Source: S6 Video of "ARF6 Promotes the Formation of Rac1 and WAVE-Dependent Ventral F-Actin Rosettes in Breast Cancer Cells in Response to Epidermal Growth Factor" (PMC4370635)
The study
The authors ask how the small GTP-binding protein ARF6 affects the actin cytoskeleton and the plasma membrane of human MDA-MB-231 breast adenocarcinoma cells, by changing ARF6 activity or silencing its expression and imaging cells on gelatin.

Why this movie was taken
It compares the cell edge in control and ARF6-silenced cells. Left panel (siNT): cell treated with a non-targeting siRNA and expressing GFP-cortactin. Right panel (siARF6): cell treated with ARF6 siRNA and expressing DsRed-cortactin. Both are shown in greyscale; brightness reports cortactin, an F-actin-binding protein, near the ventral cell surface. The two populations were mixed, plated on unlabelled cross-linked gelatin and imaged by dual-colour TIRF microscopy, which lights only the part of the cell close to the substrate. The green lines appear to mark where kymographs were taken across the cell edge. One frame per minute, 20 frames, clock printed from 0 to 19 min. Scale bar 10 µm.

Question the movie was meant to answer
How does the cell edge move over time in cells with and without ARF6, and how fast?

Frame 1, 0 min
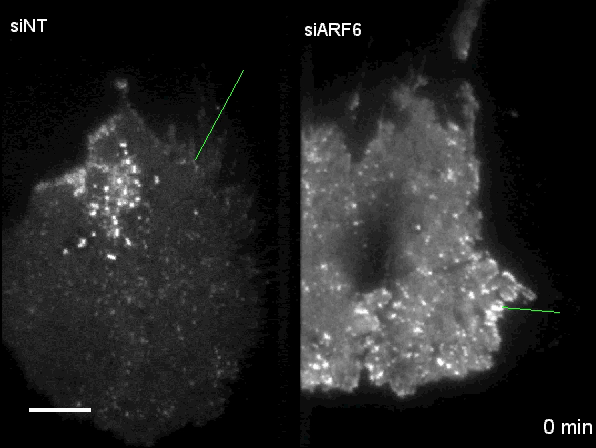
These invasive breast cancer cells move by polymerising branched actin against the plasma membrane. The Arp2/3 complex nucleates the branches and cortactin stabilises them, so cortactin accumulates in lamellipodia and ruffles. It also marks actin cores of invadopodia, which can degrade gelatin, and actin on some endosomes. ARF6 cycles between the plasma membrane and endosomes; in other work it controls membrane recycling, phosphoinositide production and Rac-driven actin assembly. Silencing it tests whether edge protrusion and retraction depend on that supply and signalling.

At the start, the control cell is well spread and concentrates cortactin in a cluster of ventral puncta near one end, probably invadopodia, although endosomal actin is possible and no matrix degradation is shown. Nearby edge segments carry cortactin-rich bands, suggesting local lamellipodial assembly. Along the kymograph line the margin has little cortactin, and faint thin processes beyond it could be filopodia or retraction fibres.

The ARF6-silenced cell is also adherent and still recruits cortactin, as puncta scattered across its ventral face and dense patches along a lobed, ruffle-like margin where its line is placed. Different fluorophores prevent comparing cortactin amounts between the cells, and one frame cannot tell whether either edge is advancing or retracting.

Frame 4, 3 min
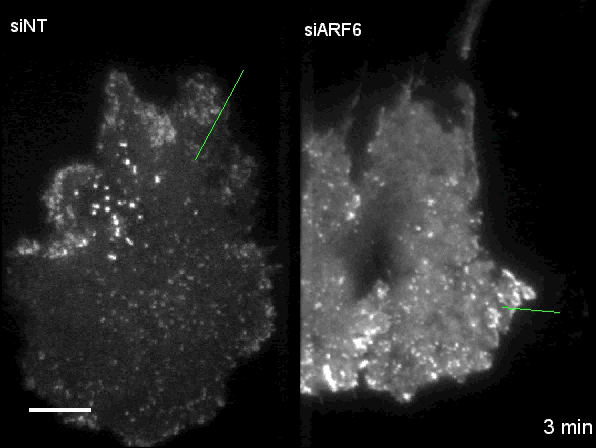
The control cell is remodelling its margin quickly, probably as Arp2/3-driven branched actin pushes some segments out while others lose support and withdraw. A broad lobe rich in cortactin puncta has spread beside and partly across the kymograph line, moving the solid margin there by about 9 µm, mostly between 1 and 3 min, into ground already crossed by faint thin processes. Cortactin has also appeared along the advancing flank below it. On the opposite flank, the former cortactin band is gone and the shoulder has pulled back, leaving a rounded lobe with a cortactin-rich rim. The cell therefore protrudes and retracts at the same time in different sectors.

Many bright puncta behind these edges hold their positions while the haze around them disperses. This favours substrate-anchored invadopodia over moving endosomes, without proving it.

The ARF6-silenced cell still redistributes cortactin between marginal patches, but its edge at the line advances only about 2 µm and its pointed lobe persists. Its opposite end thins back slightly, leaving strands that are probably retraction fibres. ARF6 loss thus appears to leave actin turnover active but yield less net edge displacement, though this is one cell each.

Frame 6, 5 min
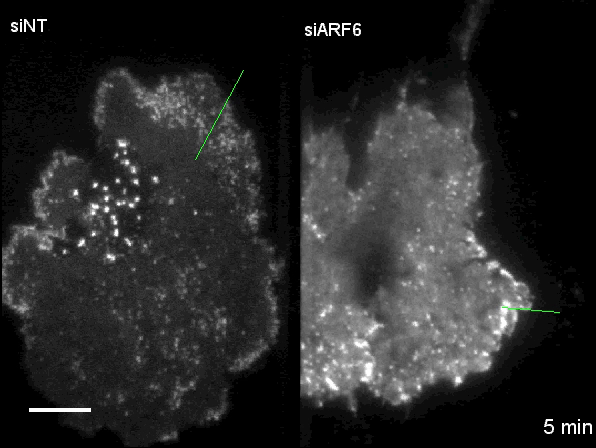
The control cell is joining separate protrusions into a broad lamellipodial front, probably as Arp2/3 nucleation spreads sideways along the membrane. The two forward lobes have filled the cleft between them, and the hollow flank beyond the line has filled with cortactin-rich edge. On the opposite side, a second lobe has pushed out over about 2 min with cortactin in a narrow rim, while its rounded neighbour has narrowed its broad band to a thin rim.

The bright puncta stay fixed, even where the surrounding ventral signal has dimmed, perhaps because membrane lifted off the gelatin, and a few more have appeared. This strengthens the case for anchored invadopodia.

The ARF6-silenced cell has rounded its pointed lobe by advancing the edge at the line about 1.5 µm, at a steady 0.8 µm/min. The control edge at its own line gains only about 0.5 µm in the same 2 min, because its growth has moved to the cleft and flank. The silenced cell's cortactin-rich edge can therefore still protrude; for this interval, the difference lies in how much margin is remodelled rather than in local speed, tempering my earlier conclusion.

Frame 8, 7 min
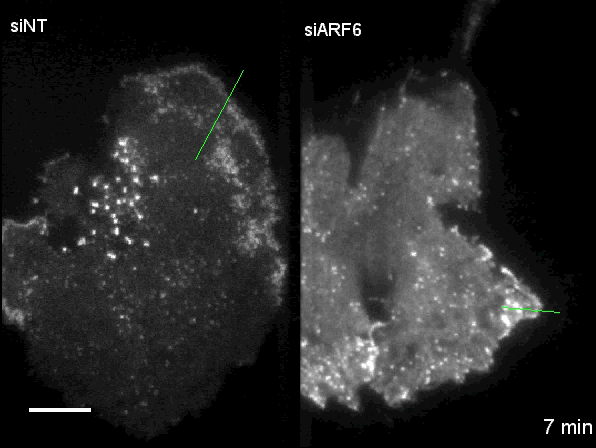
The control cell is polarising, advancing its joined front while withdrawing its rear. Its front moves outward by about 1 µm at the line and 2 µm along the adjoining flank, and cortactin separates into a thin leading rim and a patchy band several micrometres behind it. Probably Arp2/3 keeps nucleating at the membrane while older branched actin is left behind or flows rearward. The rounded opposite lobe loses its cortactin rim and fades, and the rear margin loses its own and pulls back about 2-3 µm, but the neighbouring side lobe keeps a strong rim. Actin assembly is therefore biased toward the front, perhaps by Rac activity, rather than confined to it. The bright puncta stay put, still fitting invadopodia.

The ARF6-silenced cell extends a narrower, cortactin-rich tip roughly 2 µm along the line while its lower shoulder stays in place, re-forming the point. Beside it, a notch appears and cuts about 6 µm inward, mostly in the last minute, probably through myosin contraction or adhesion loss, although membrane lifting beyond TIRF range would look similar. Meanwhile the dim zone under the cell centre shrinks by about half, probably as ventral membrane settles back toward the gelatin. This corrects my impression of limited margin remodelling: this cell can also change its edge rapidly.

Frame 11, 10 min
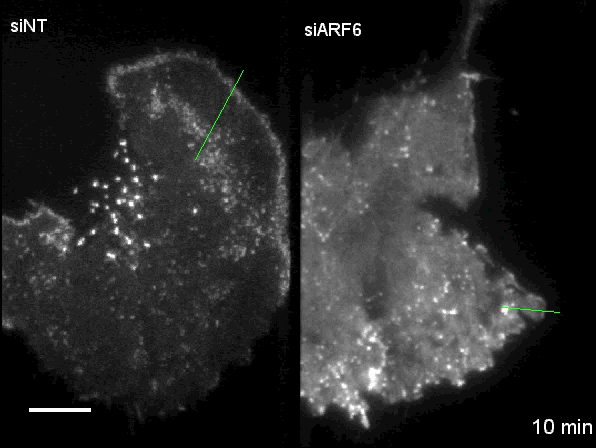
The control cell consolidates its front into a continuous lamellipodium: the broken cortactin edge becomes a thin, even rim that advances roughly 2-2.5 µm. Arp2/3 assembly is probably now concentrated in a narrow zone at the membrane. The inner cortactin band separates further from this rim and shifts inward, supporting rearward flow of older actin or renewed assembly deeper in the cell. The opposite end shortens by about 3 µm, leaving thin strands that are probably retraction fibres. The faded side lobe disappears, yet the nearby puncta hold position, as anchored invadopodia would. The neighbouring lobe protrudes several micrometres toward them, so the cell still assembles actin away from its main front.

The ARF6-silenced tip gains about 1 µm by 9 min, then slips back slightly as its cortactin dims, suggesting assembly no longer outpaces retraction. Its lower margin pushes out a thin, cortactin-rich process about 5 µm long by 10 min. Its notch deepens by about 3 µm, while the opposite cleft partly fills, cortactin lines the upper lobe, and the dim central zone closes. Its remodelling remains active but scattered, without one broad front.

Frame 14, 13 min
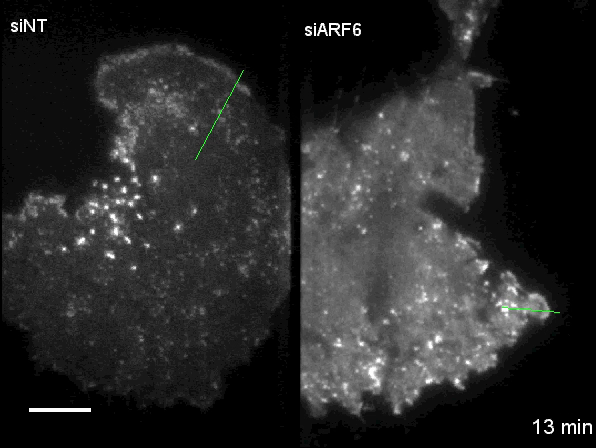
The control cell shifts its lamellipodial activity rather than holding one uniform front. The upper front still advances roughly 1 µm behind a cortactin rim. The flank just beyond the kymograph line also advances until 12 min, then by 13 min loses much of its rim and withdraws about 1 µm. Arp2/3 assembly has probably declined there, so protrusion no longer outpaces retraction. The inner band breaks up and fades near the line, as expected if older branched actin disassembles. Meanwhile cortactin builds along the concave margin linking the front to the puncta, and the neighbouring lobe spreads among them, mostly by 12 min. Many puncta remain in place, so they still look anchored. The continuous front I described earlier was therefore short-lived.

The ARF6-silenced cell makes a cortactin-rich bulge on its lower margin at 11 min, then withdraws much of it, leaving a spike. Its tip narrows and slips back by 12 min, then rounds up and regains nearly 2 µm in one minute, for a net gain of about 1 µm. From 12 min the thin strand beyond its upper end widens and fills with cortactin puncta, although whether it belongs to this cell is unclear. Its notch persists, and cortactin gathers in clumps beside it. Actin assembly thus continues in local bursts that yield little lasting advance.

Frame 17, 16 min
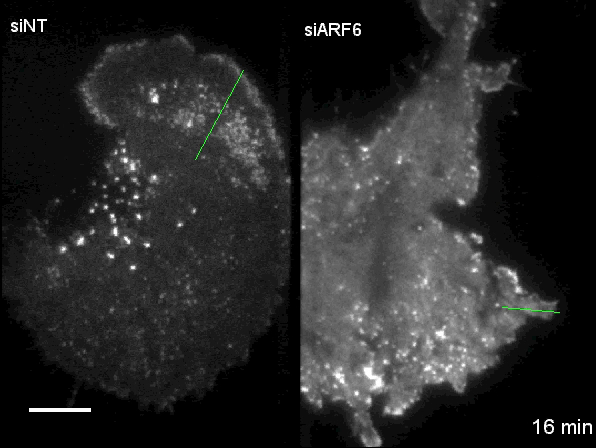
The control cell restarts Arp2/3-driven protrusion along the flank beyond the kymograph line, so the decline I described at 13 min was only a pause. Its front first splits, with a small cleft beside the line from 14 min, while its leading lobe widens sideways by about 2 µm. By 15-16 min a cortactin rim returns along the flank, which advances about 2 µm from its 14 min low. A dense cortactin band appears several micrometres behind at about the same time, favouring actin assembly deeper in the cell over simple rearward flow. The edge at the line gains about 1.5 µm. Meanwhile the neighbouring lobe fades back, leaving puncta fixed in a darkened area, the strongest sign yet of anchorage.

The ARF6-silenced cell narrows its tip into a spike but gains only about 1 µm. It also extends a lower process about 5 µm, mostly by 15 min, and pushes a cortactin-rimmed side process about 4 µm outward near its upper neck. The neck itself becomes continuous with the strand beyond it and broadens to several micrometres, while the notch partly fills. Silencing therefore has not blocked rapid protrusion here; the extensions are narrow and dispersed.

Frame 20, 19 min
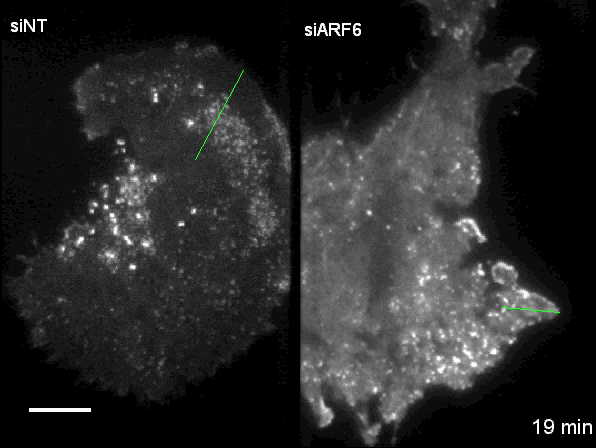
The control cell is letting its front lapse while cortactin assembly travels sideways. The rim fades from the upper front, which slips back about 1 µm, and by 19 min near the kymograph line, but persists on the flank beyond, while the edge at the line gains less than 1 µm. The far end of the inner band extends roughly 12 µm along the flank in 3 min, more than half of it by 17 min, and the band dims by 19 min without shifting rearward at the line. This suggests a lateral wave of branched actin assembly and weakens my earlier idea of rearward flow. A finer cortactin haze also returns around the fixed puncta, mainly in the last minute.

The ARF6-silenced tip pulls back about 2 µm by 18 min, then regains it and slightly more within one minute as a broader cone with cortactin along its upper side. Small cortactin-rimmed lobes grow beside the notch, and the upper side process lengthens about 3-4 µm, while the lower process thins.

ARF6 loss thus leaves fast local protrusion possible. In these single cells, the difference lies more in how broadly protrusions are coordinated; relative edge speeds need more cells.

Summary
These cells advance by building branched actin against the membrane, and cortactin marks much of that assembly. The control cell starts with little cortactin along its line. By 5 min it has pushed out several lobes and joined two into a broad front. By 10 min a thin, continuous cortactin rim leads, with a second band several micrometres behind, while the rear withdraws. Rim and band largely fade along the flank by 13 min, as the flank slips back about 1 µm, then return by 15-16 min. By 19 min the band spans the flank while the upper front has lost its rim. Meanwhile the opposite side lobes advance and withdraw, but many puncta, probably invadopodia, stay in place.

The ARF6-silenced cell keeps assembling cortactin-rich actin, but mainly in patches. Its tip alternates between pointed and rounded, a notch opens from about 7 min, a dim zone under its centre closes by about 10 min, and narrow processes grow, first briefly at 10 min and then from 14 min. Its upper neck also broadens. It protrudes without forming one sustained broad front. Reduced membrane supply or Rac signalling could explain this, but neither is visible here.

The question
Partly. Along the lines, the control edge advances roughly 15 µm in 19 min (about 0.8 µm/min), and the ARF6-silenced edge about 8 µm (about 0.4 µm/min). Most of the difference arises by 3 min, when a control lobe has spread about 9 µm and the silenced edge has gained 2 µm. If the faint processes at 0 min count as edge, the control gain falls to about 11 µm. After 5 min the control gains another 5-6 µm, fairly steadily until 18 min, and the silenced edge about 4 µm. The silenced tip is not slow throughout: it advances at about 0.7 µm/min until 9 min, then repeatedly loses and regains about 2 µm. Control protrusion is thus broader and more persistent at the line, rather than always faster. The 0, 3 and 9 min frames show these speeds best, and the 10 and 19 min frames show broad versus pointed protrusion. One cell per condition, chosen line positions and a control flank that reaches the image border prevent a general conclusion.

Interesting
1. Control puncta stay fixed while the surrounding ventral signal disappears (10 and 16 min) and returns (13 and 19 min). About 60% of those present at 4 min are found at the same places 15 min later. Anchored invadopodia may hold membrane to the gelatin while its surroundings lift. I am fairly confident of the fixed positions, less so of their identity. Fluorescent gelatin, TKS5 and a membrane marker would test this.

2. The control's inner cortactin band appears, fades by 13 min, then re-forms and spreads about 12 µm along the flank from 16 to 19 min. It could be a recurring lateral actin wave. At about 4 µm/min it outruns the roughly 1.6 µm/min mean of ventral actin waves in U2OS cells [PMC3206032], so nearly simultaneous assembly along the flank is also possible. Confidence is moderate, because two appearances do not establish a rhythm. Faster, longer imaging with actin speckles and Arp2/3 inhibition could separate waves from rearward flow.

3. At 19 min the silenced cell has a small rounded lobe with a cortactin rim beside its notch. It may be bleb-like, suggesting pressure-driven protrusion where broad lamellipodia fail, or simply a small ring-shaped ruffle. Confidence is low. Membrane and actin co-imaging, myosin inhibition and siRNA-resistant ARF6 rescue would distinguish these and test whether ARF6 loss is responsible.

